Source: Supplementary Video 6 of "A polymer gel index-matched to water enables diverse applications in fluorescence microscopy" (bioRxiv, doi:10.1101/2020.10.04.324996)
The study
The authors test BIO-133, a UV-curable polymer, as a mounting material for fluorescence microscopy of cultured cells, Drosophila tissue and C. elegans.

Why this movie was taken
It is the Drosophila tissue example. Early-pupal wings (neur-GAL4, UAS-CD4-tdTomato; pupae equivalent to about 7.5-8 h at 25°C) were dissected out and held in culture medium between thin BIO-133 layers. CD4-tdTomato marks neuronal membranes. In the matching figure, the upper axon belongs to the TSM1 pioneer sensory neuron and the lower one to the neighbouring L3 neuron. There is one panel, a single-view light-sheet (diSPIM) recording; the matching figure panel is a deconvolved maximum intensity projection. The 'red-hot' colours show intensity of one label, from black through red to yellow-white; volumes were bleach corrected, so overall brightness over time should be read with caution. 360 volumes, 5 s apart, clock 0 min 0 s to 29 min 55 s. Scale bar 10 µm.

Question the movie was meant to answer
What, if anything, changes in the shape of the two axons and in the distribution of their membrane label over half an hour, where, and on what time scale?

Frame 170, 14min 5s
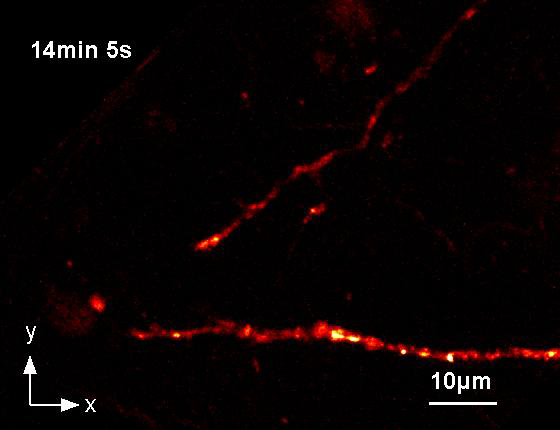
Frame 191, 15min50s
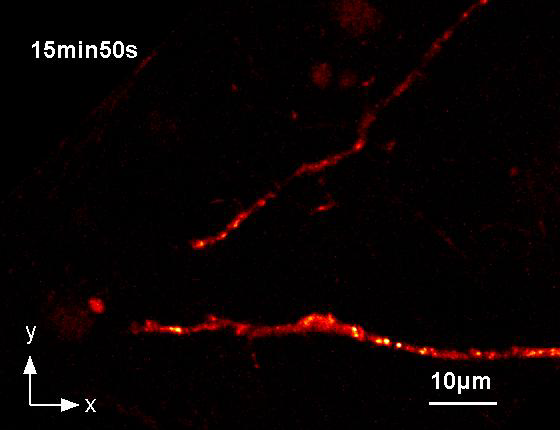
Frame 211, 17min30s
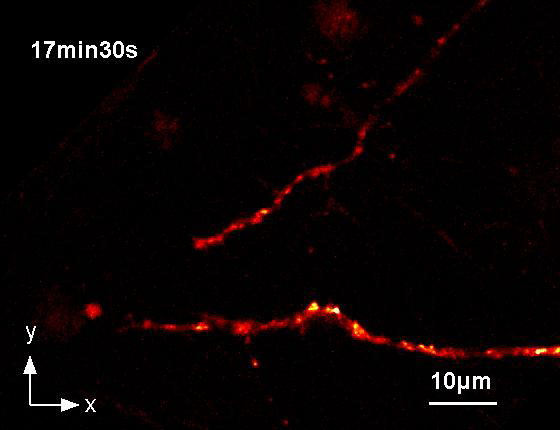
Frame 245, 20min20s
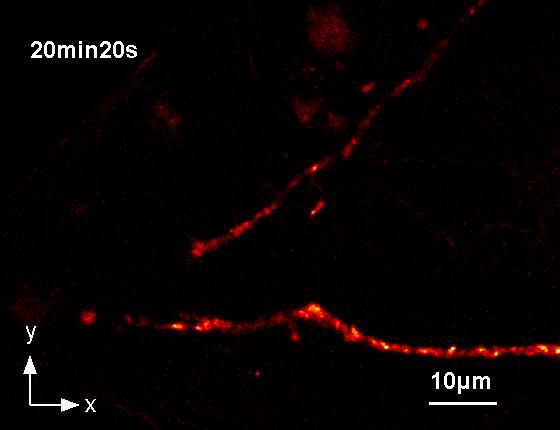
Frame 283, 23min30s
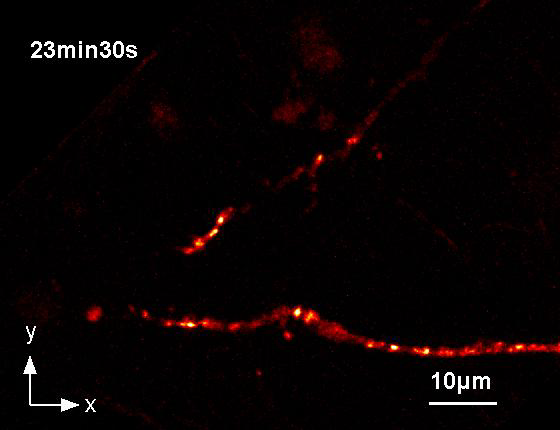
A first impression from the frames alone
L3's arch sits opposite TSM1's side-branch end, and the two drift together. Seen: from about 18min45s to 22min10s the arch crest and the TSM1 branch end stay aligned along L3's axis to within about 1 µm in each sampled frame, and both move roughly 2 µm tipward. At 17min5s and 17min30s an isolated CD4-tdTomato spot also lies between them, above the crest. TSM1's main tip does not share this movement. By 24-30 min the crest runs 2-3 µm or more ahead of the branch. Known: filopodia can be too thin for a membrane label to show, yet still adhere and pull. Inference: a fine bridge or adhesion between branch and L3 could lift or hold the arch, so the axons may interact mechanically before any visible contact. Against this, the arch forms at an L3 swelling that already lay there, and both structures could ride on the same patch of tissue.

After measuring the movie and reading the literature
Axon arch and neighbour's branch align only briefly
In one fly wing, a bend in one axon lies opposite a neighbouring axon's side branch for about five minutes and both slide about 2 µm the same way, but the bend began while the branch was elsewhere, no joining thread was detected and the bright spot between them is a passing particle, so this movie does not show that the two are linked.

The first reader saw an arch in L3 opposite the free end of TSM1's side branch, both sliding tipward, and suggested a fine bridge. The picture is accurate; coupling is not supported. All of this is one event in one wing. Depth, cutting and a second label could not be tested.

Seen: over frames 206-268 the branch end stayed within about 1 µm of the crest in nearly every frame (86% then 100%; by branch centroid 43% then 95%), and both averaged -0.54 µm/min. The match is looser in detail: in 226-268 the crest moved twice as fast as the branch (-0.68 versus -0.31), and in 206-226 TSM1's tip moved tipward too (-0.43). Four of four fixed landmarks moved 0.15 µm or less. Afterwards the crest led by 2.3-2.7 µm.

Three results argue against a link. Timing: L3 began rising at frames 121-129 with the branch end still tipward of the site, and nearly half the rise was done by frame 177 with that end about 3 µm away. During frames 165-206 the branch moved rootward while the crest hardly moved along x. Fine movement: trend-removed correlations are +0.25 and -0.48, 0.37 with p=0.16 over the longer span, and -0.54 for ten 30-s steps. Thread: 5 of 6 segments of the joining line show no excess, where an added line of 4/765 would have shown.

Results the other way: 8 of 10 steps share a sign; one delayed lag gives 0.48 (branch 2.5 min ahead) among 13 scanned, with -0.46 at an opposite lag; and one segment beside the bright crest shows a small excess, 0.92 versus 0.38±0.15, inside compression blocks. The thread control did not go through video compression, so dimmer or unlabelled threads remain possible.

The spot is a traveller, not a bridge. It lies above the L3 flank by frame 156, crosses the gap and passes the crest to 6.4 µm tipward by frame 254. It and the arch both peak near frame 222; that is a lead from one coincidence.

Inferred: two mostly independent movements, with the branch perhaps carried by its own stalk base, which drifted at the same rate. What lifted L3 is untested.

The paper shows the branch and a TSM1 bend in Fig. 3c and says the axons are 'shortly before fasciculation', but the parts read do not describe or plot the arch; Supplementary Figs 8 and 9 add nothing on it. Protrusions pulling on neighbouring axons are known in cultured mouse axons.

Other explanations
1. Fine adhesive bridge pulling on L3 (about 10%). For: mean rates; delayed step correlation above; a small on-line excess next to L3 in frames 206-226, 0.92 versus 0.38±0.15, within compression blocks around the bright crest; another mid-gap, 0.77 versus 0.21±0.26, in 270-340 when the two were no longer aligned. Against: 5 of 6 segments in the two alignment windows show no excess. A thread of 4/765 added to the decoded frames before the same analysis raised every segment by about 1.6, and 8/765 in alternate frames likewise; a faint TSM1 filopodium visible in frames 173-188 measures 15/765. The added line did not pass through video compression, so real sensitivity is lower, and an unlabelled or dimmer thread is not excluded. Timing is the main argument against.
2. Shared local tissue movement (about 8%). Against: fixed landmarks. Their depths are unknown, so local flow at axon depth remains possible, and the tip's co-movement in 206-226 fits it.
3. An unlabelled moving cell or the spot's carrier deforming L3 (about 10%). For: the spot moves away from L3 during the rise and both peak near frame 222. Against: the spot is 5-11 µm above the shaft and crosses the crest line. Its identity is unknown.
4. Display or compression artefact (about 2%): the shapes are large and saturated; only faint-signal tests are affected.

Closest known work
PMC5478281 (opened), nearest: cultured mouse olfactory axons, where thin lateral protrusions 'can attach to nearby axons and pull on them'. Same: the proposed mechanism. Different: culture, actual contacts; here no thread or contact is seen. Left as new: only an unexplained transient alignment in one wing, not a mechanism.
PMC10244976 (opened): review of TSM1 in the fly wing, filopodia and actin fluctuations; same neuron, no L3 arch or branch-L3 coupling in the passages returned.
PMC10897427 (opened): protrusion network and hemocytes between pupal wing layers (13 h on); a possible unlabelled substrate, no axon deformation in passages read.
The original TSM1 live-imaging papers were not found by search, so they are unread.

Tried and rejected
First L3 trace had too narrow a y window, redone in a check. First drift script failed, redone with a shift control. First thread average mixed in the passing spot and bright ends and injected its control after sampling; replaced by segments and by injection into frames. Crest x unstable before about frame 180 (no clear arch), so a fixed column was used for onset; this instability also weakens the early part of the 165-206 comparison. Least-squares tip slope had outliers; replaced by robust slopes, which show the tip did move in 206-226. Spur tracking jumped and was dropped; stalk base used only to frame 268. Absolute brightness not used because of bleach correction and colour map. 'Not real' refers to the coupling; the alignment itself is real.

